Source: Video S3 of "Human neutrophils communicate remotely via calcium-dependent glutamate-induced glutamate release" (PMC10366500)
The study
The authors isolate neutrophils from the blood of healthy volunteers, keep them lightly attached to coated coverslips (a "semi-suspension" that partly restricts movement), and use patch-clamp and imaging to study signalling by calcium, glutamate and NMDA receptors.

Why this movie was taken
One neutrophil is stimulated while calcium is imaged in the whole field; apparently no receptor blocker is present. In the related figure the stimulus is a 50 pA current through a patch pipette. Cells are loaded with the calcium dye Fluo-4 (wide-field fluorescence); false colour shows its intensity, here blue (lower) to green (higher). A red dot is said to mark the stimulated cell during stimulation. Single panel; printed clock 0 to 71 s over 200 frames (about 0.36 s apart if evenly spaced). Whether clock zero is the stimulus onset is unsure. Scale bar 5 µm.

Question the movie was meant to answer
When one neutrophil is stimulated, does calcium change in it or in other cells in the field, and if so, in which cells and when?

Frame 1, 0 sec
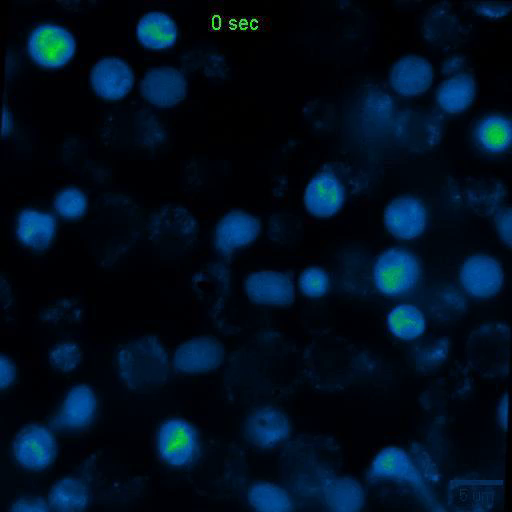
These are human blood neutrophils, lightly attached, so most keep the rounded form of cells that are not crawling, while a few are elongated and one near the lower edge trails a long tail, showing that some have polarised. A resting neutrophil holds cytosolic calcium near 100 nM by pumping it out of the cell and into internal stores. In other work, receptor activation raises it within seconds through IP3-triggered store release, followed by entry across the plasma membrane. NMDA receptors would offer another entry route, opening when glutamate and a co-agonist bind and depolarisation relieves their magnesium block. The experiment asks whether exciting one neutrophil raises its own calcium, and whether a released signal such as glutamate carries the response to cells it does not touch.

At clock zero the field looks like a mixed baseline: most cells give low, fairly even Fluo-4 signal, while a scattered minority are brighter, often in a central patch or band. Those could have higher calcium, but Fluo-4 is not ratiometric, so more dye or a thicker cell body would look the same. The faint, granular cells probably hold little dye, being poorly loaded or leaky. No stimulated cell is marked yet, and the bright cells form no cluster around a single source, so each cell's later change matters more than its starting brightness.

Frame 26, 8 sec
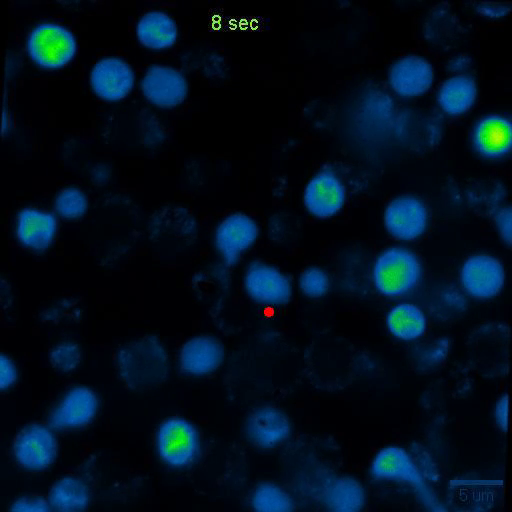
Stimulation has begun, and calcium is probably already starting to rise in the stimulated neutrophil, without a clear wave spreading from it. The marker appears by 1 s beside the elongated central cell, presumably the stimulated one. From about 3 s this cell's Fluo-4 signal climbs gradually, gaining about a fifth more than most cells do by 8 s, while it rounds up and puts out a small bulge. The already bright cell at the right edge rises earlier, from about the time the marker appears, and steps up again near 8 s. A pointed cell at the upper left brightens between 2 and 5 s and then holds, while a cell toward the lower left brightens briefly near 6 s and falls back. The small neighbour of the stimulated cell loses roughly a quarter of its signal.

The scale bar brightens too, so small gains shared by most cells are no evidence for calcium. Actomyosin contraction probably rounds the oval cell below and concentrates its dye, which accounts for nearly all of its gain. A diffusing transmitter such as glutamate could cross this field within seconds, so response order need not follow distance, but spontaneous activity would also explain scattered rises.

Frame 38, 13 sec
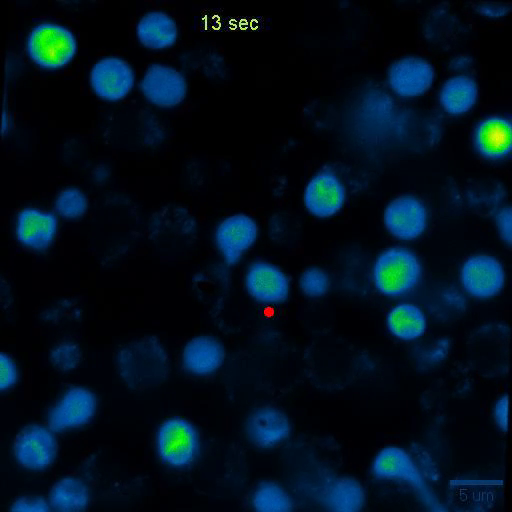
Calcium keeps rising in the stimulated neutrophil, as a gradual climb rather than a sudden step. Its Fluo-4 signal has grown steadily since a few seconds after the marker appeared and is now nearly half above what most cells show. The cell also becomes rounder and more compact, but it shrinks too little to explain the gain by concentrating its dye. This slow build-up over about ten seconds argues against one brief influx; slow store release or entry building up past the pumps is my guess.

The cells cut by the left edge and by the lower right edge climb gradually too, and the lobed cell at the far left gains a little. The early right-edge cell stays high, the small neighbour keeps dimming slightly, and the oval cell below rounds further with little gain of its own. Response therefore still does not follow distance, which fits unequal sensitivity to a diffusing signal, or independent activity. Because the early right-edge cell began rising before the stimulated one, the stimulated cell's calcium rise cannot simply have been its trigger.

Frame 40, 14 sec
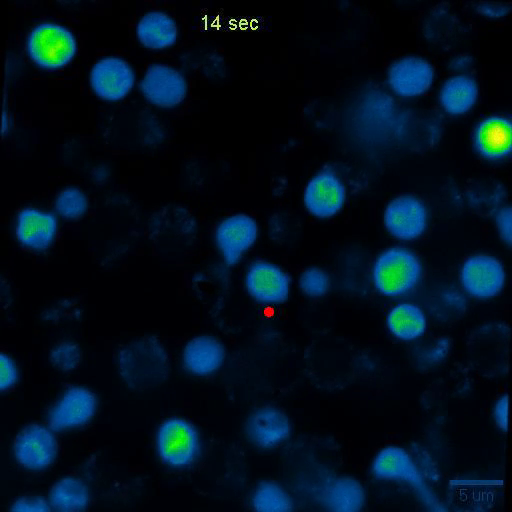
The stimulated neutrophil continues its calcium climb, and no other cell clearly joins in during this interval of under a second. Its Fluo-4 signal is slightly higher than before across most of the body, so release or entry is probably still outpacing removal by the plasma-membrane and store pumps. The right-edge cell also stays very bright, while the small neighbour and the oval cell below remain low.

All cells dim and recover together within a frame or two, which points to a change in illumination, because separate cells would not clear and regain calcium in such unison. Faint gains shared by many cells are weak evidence for calcium for the same reason; the larger rise confined to particular cells, including the stimulated one, is harder to explain this way.

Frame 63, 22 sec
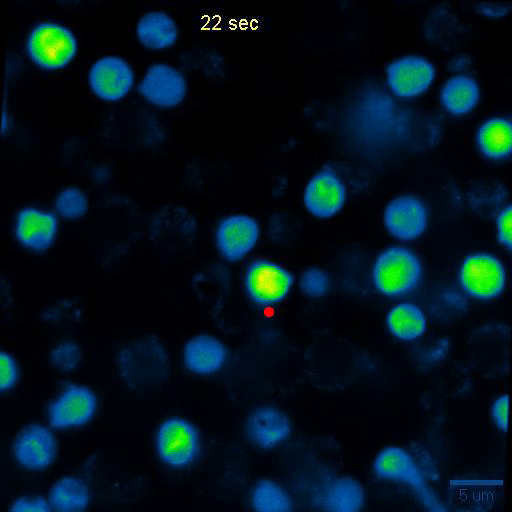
The stimulated neutrophil is still building its calcium response, so what began as a slow rise is now a strong one. Its Fluo-4 signal climbs steadily from 14 s until the cell, now nearly round, is among the brightest in the field at more than twice the level of cells that show no response of their own. Calcium delivery must therefore be outrunning the pumps, probably through store release plus sustained entry.

Other neutrophils now follow. The cell cut by the right edge is first: it turns up at about 18 to 19 s and climbs in two steep bouts, at 19 to 20 s and from about 21.5 s. The round cell next to it, far to the right of the stimulated one, creeps up from about 16 s and begins a steep rise only near 21.5 s. The pointed upper-right cell rises abruptly at about 22 s, and the cell cut by the lower right edge climbs gradually throughout. The small neighbour does not rise. Glutamate could diffuse that far in about a second, so these staggered delays would have to reflect gradual release or each cell's own latency; coincidental activity remains possible. The early right-edge responder is dimming while others rise, which suggests that its calcium is being cleared. The cell above the stimulated one retracts its tail and brightens slightly, perhaps only because it rounds up.

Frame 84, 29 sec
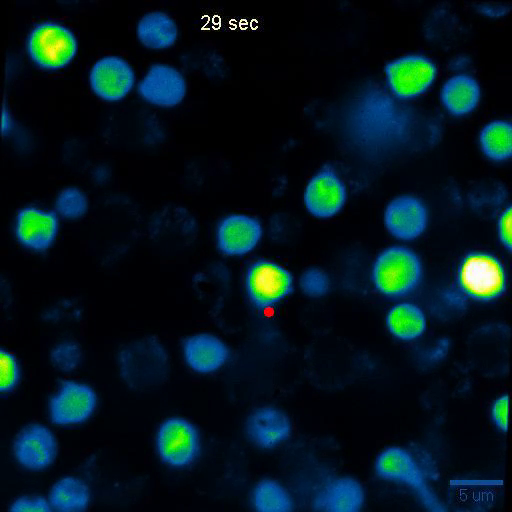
The calcium response in the stimulated neutrophil passes its peak while several distant cells complete abrupt ones. The stimulated cell's Fluo-4 signal peaks around 23 s, holds for a few seconds and is slipping by 29 s, so the pumps now slightly exceed delivery although the marker is still present.

The round far-right cell rises steeply between about 21.5 and 24 s, peaks around 25 to 27 s near the top of the display scale, which may hide the true peak, and eases slightly. A slow foot followed by a steep upstroke suggests regenerative release, probably IP3-receptor channels reopening on calcium they released, rather than steady influx alone. The edge cell above it peaks at about 25 s and starts to fall. The pointed upper-right cell jumps in steps between 22 and 24 s, then climbs only slowly. On the opposite side, the cell cut by the left edge rises quickly from about 22 to 27 s, and the one at the lower right edge steps up from about 27 s. The early right-edge responder keeps clearing calcium, and the small neighbour does not rise. Several upstrokes thus fall within a few seconds of the stimulated cell's peak, on both sides of the field; this fits a shared signal crossing different thresholds, though independent activity is not excluded.

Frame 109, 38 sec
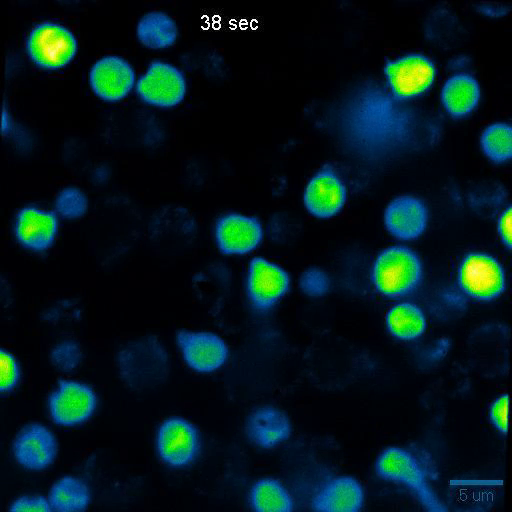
The stimulated neutrophil is now clearing calcium faster than it delivers it, while other neutrophils begin or extend their responses. The marker disappears between 30 and 31 s, when the cell's Fluo-4 signal is already falling. The fall continues over several seconds and slows by 38 s, well above the starting level, as expected if pumps gradually win over residual release or entry. The cell also grows a pointed protrusion, so actin-driven spreading and thinning may add to the dimming. The far-right responder also loses signal.

In the upper-left pair, the pointed cell starts rising at about 29 to 31 s, as stimulation is ending, and brightens in small steps throughout its body until 38 s. The pointed upper-right cell climbs again to a peak at about 36 s and is falling by 38 s, and the edge cell near the far-right one makes a small second peak at 36 to 37 s. A cell cut by the lower edge jumps within about two seconds near 34 s, the tailed cell near that edge brightens at about 32 s and starts to fade by 37 s, and the lower-left cell steps up near 34 to 35 s. Responses that begin after the marker has gone would need a lingering signal, a relay by other responders or the cells' own activity. The small neighbour does not rise, so nearness alone still does not predict a response.

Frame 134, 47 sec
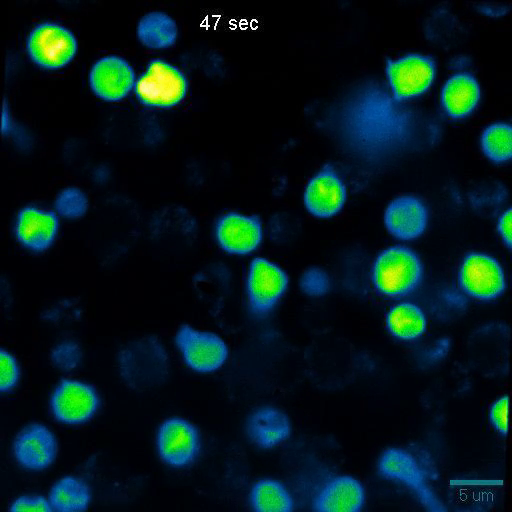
The pointed neutrophil of the upper-left pair now turns its calcium rise into the strongest response in the field, more than ten seconds after stimulation ended. Its Fluo-4 signal keeps climbing from 38 s, most steeply at about 40 to 43 s, pauses briefly, then climbs again to make it the brightest cell by 47 s. Such a stepwise climb suggests repeated bouts of calcium-assisted store release through IP3 receptors, perhaps with added entry. Its adjacent partner shows only a smooth gain of the kind that the brightening display would produce, so any signal passing between these neighbours is not enough to trigger a clear rise.

Elsewhere, the far-right responder and the edge cell beside it continue clearing calcium, while the stimulated cell is nearly steady above its starting level, as if residual delivery now almost balances the pumps. The pointed upper-right cell dims until about 45 s and then recovers slightly, while its round neighbour steps up at about 42 s. The early right-edge responder makes a small second rise from about 40 s, so at least two cells are now starting a second bout. In neutrophil-like cells, sporadic calcium oscillations also occur without stimulation (PMC12354650), so independent activity becomes harder to dismiss so long after the stimulus.

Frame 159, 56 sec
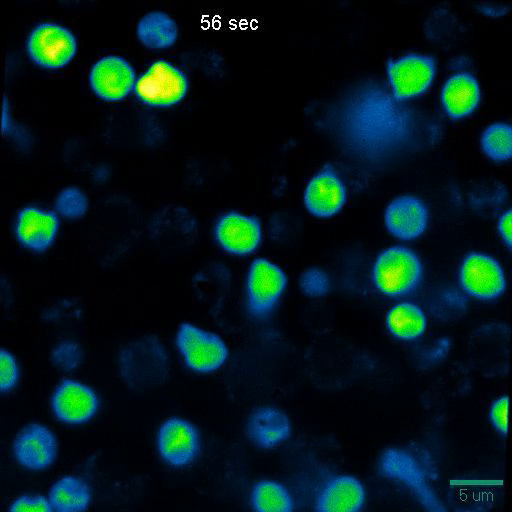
The neutrophils are now mostly clearing or holding calcium, with few fresh rises. The pointed cell of the upper-left pair reaches its highest Fluo-4 signal around 50 to 52 s and has lost about a tenth by 56 s, yet remains the brightest cell. Pumping therefore now begins to exceed delivery through store release or store-operated entry, although signal near the top of the display could hide part of the peak. Its partner shows no clear rise of its own.

The pointed upper-right cell makes a smaller second peak at about 48 to 50 s and then dims, the early right-edge cell also completes its second rise and falls, and the far-right responder declines slowly after a pause. Two separate peaks in one cell suggest oscillating store release rather than a single imposed pulse. The stimulated neutrophil nearly holds its partial elevation, and its small neighbour stays low. The oval cell below is the main exception: it brightens in steps from about 48 s and broadens its blunt extension, so calcium may be rising late, but reshaping could redistribute dye and cell thickness. The tailed cell near the lower edge keeps losing signal. Slow, unsynchronised recovery suggests that each cell sets its own clearance, without showing whether a common signal started the responses.

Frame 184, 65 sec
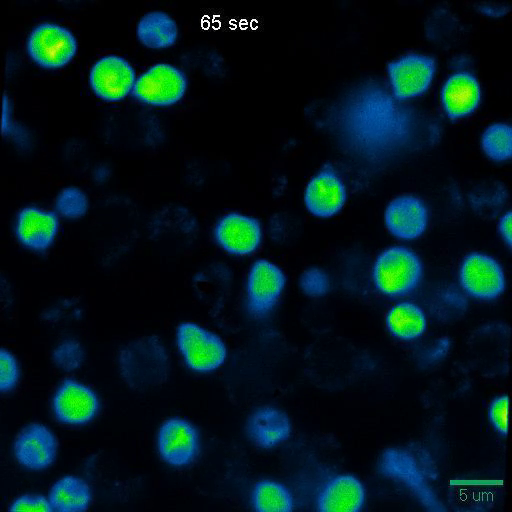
Clearance now dominates in several responders, although a few neutrophils still receive calcium. The pointed cell of the upper-left pair, the last strong responder, continues the decline that began a few seconds before, loses about a fifth of its Fluo-4 signal and levels off near 65 s while its outline becomes smoother. Its pumps have probably overtaken store release and entry. Its partner keeps nearly the same signal, so it gives no sign of a late response to contact.

The stimulated neutrophil leaves its partial plateau and dims further, though reshaping may contribute. The far-right responder and the pointed upper-right cell also keep declining. The latter's round neighbour makes only a slight step near 60 to 61 s as a small point forms on its edge. A clearer second rise comes from the cell cut by the lower edge, which brightens again at about 56 to 58 s, and the oval cell steps up once more by about 60 s. The cell cut by the lower right edge turns upward again from about 61 s. Renewed activity some 30 s after stimulation ended fits a cell's own oscillations at least as well as a persisting signal. The small neighbour still does not rise.

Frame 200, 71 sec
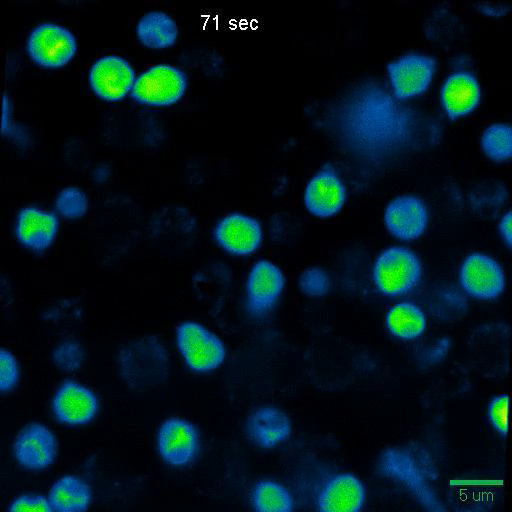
The neutrophils are mostly finishing recovery, and no new abrupt calcium rise appears before the recording ends. The stimulated cell's Fluo-4 signal falls by about another tenth, so pumping still exceeds any residual release or entry. The pointed upper-right cell and the far-right responder also lose more than a tenth, while the pointed cell of the upper-left pair has levelled off and stays bright. The round upper-right neighbour eases slightly, so its last gain was brief and modest. The cell cut by the lower right edge is the exception: it brightens a little further until about 69 s, a slight second rise in a cell seen only in part, while the early right-edge responder above it keeps dimming.

Overall, stimulation was accompanied by a slowly building calcium rise in the marked neutrophil and staggered rises in some distant ones, while its nearest small neighbour did not respond. Glutamate acting on unequally sensitive cells could produce this, but the movie alone cannot separate it from spontaneous activity; an unstimulated recording and NMDA-receptor blockade would be needed.

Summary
Neutrophils keep cytosolic calcium low by pumping it out and into stores; store release and membrane entry can raise it, probably helped by calcium-assisted release here. The stimulated cell, marked from about 1 s to 30 s, responded gradually: its Fluo-4 signal climbed from about 3 s, peaked near 23 s at about 2.5 times the level of unresponsive cells, and then fell in stages. Of 29 cells followed, eight others made clear rises of their own. The early right-edge cell rose from about 1 s. Four more rose steeply around the stimulated cell's peak: the cell at the right edge (19-25 s), the far-right cell (21-25 s), the pointed upper-right cell (22-24 s, with a peak at 36 s and a second at 50 s) and the left-edge cell (22-27 s). The lower right-edge cell climbed gradually to about 32 s. The pointed upper-left cell began at about 30 s and peaked at 50-52 s, and a lower-edge cell jumped at 34 s. The fixed scale bar brightens about threefold over the movie, probably because the display corrects for bleaching, so the smooth gains shared by many cells, including the upper-left partner, are not evidence for calcium. Abrupt rises confined to single cells cannot come from this.

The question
Partly answered. Calcium very probably rose in the stimulated neutrophil and in several cells that did not touch it. Its small neighbour did not rise at any time. Upstrokes on both sides of the field within a few seconds of the stimulated cell's peak are suggestive of a shared signal, and activated human neutrophils are known to release glutamate and the co-agonist D-serine (PMC6796524). The movie still does not show that stimulation caused the distant rises: there is almost no baseline, one cell rose before the stimulated one, order does not follow distance, and some cells first rose, or rose again, after the marker had gone. Sporadic oscillations occur without stimulation in neutrophil-like cells (PMC12354650). In a companion recording from the same paper no unmarked cell makes an abrupt rise, but I could not establish whether a receptor blocker was present in it. No blocker is apparently applied here, so NMDA receptors remain untested.

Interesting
1. The small round neighbour, a similar small cell at the left, one cell near the top and the faint granular cells share a fall of roughly a fifth to a third over the first 20 s and then stay flat. They may lose dye faster, by bleaching or leakage, and may be dead cells, fragments or another cell type. I am confident of the shared fall, not of their identity. Staining for CD66b and viability, then adding ionomycin, would test this.

2. The tailed cell near the lower edge brightens at about 32-36 s, then loses more than half of that signal and looks faint by 71 s. A calcium rise followed by membrane rupture and dye leakage is possible, as is clearance with thinning or leaving focus; confidence is low. Propidium iodide and a calcium-insensitive dye would separate these. A rupturing cell might itself release signals.

3. Protrusion and calcium are only loosely coupled. The pointed upper-left cell has its point by 14 s, well before its main rise, and the oval cell extends a blunt process before its late brightening, whereas the stimulated cell is roundest near its peak and forms its protrusion as the signal falls. Calcium may therefore accompany reshaping without starting it; confidence is moderate. Imaging actin with a ratiometric calcium dye, with and without BAPTA, would test this.

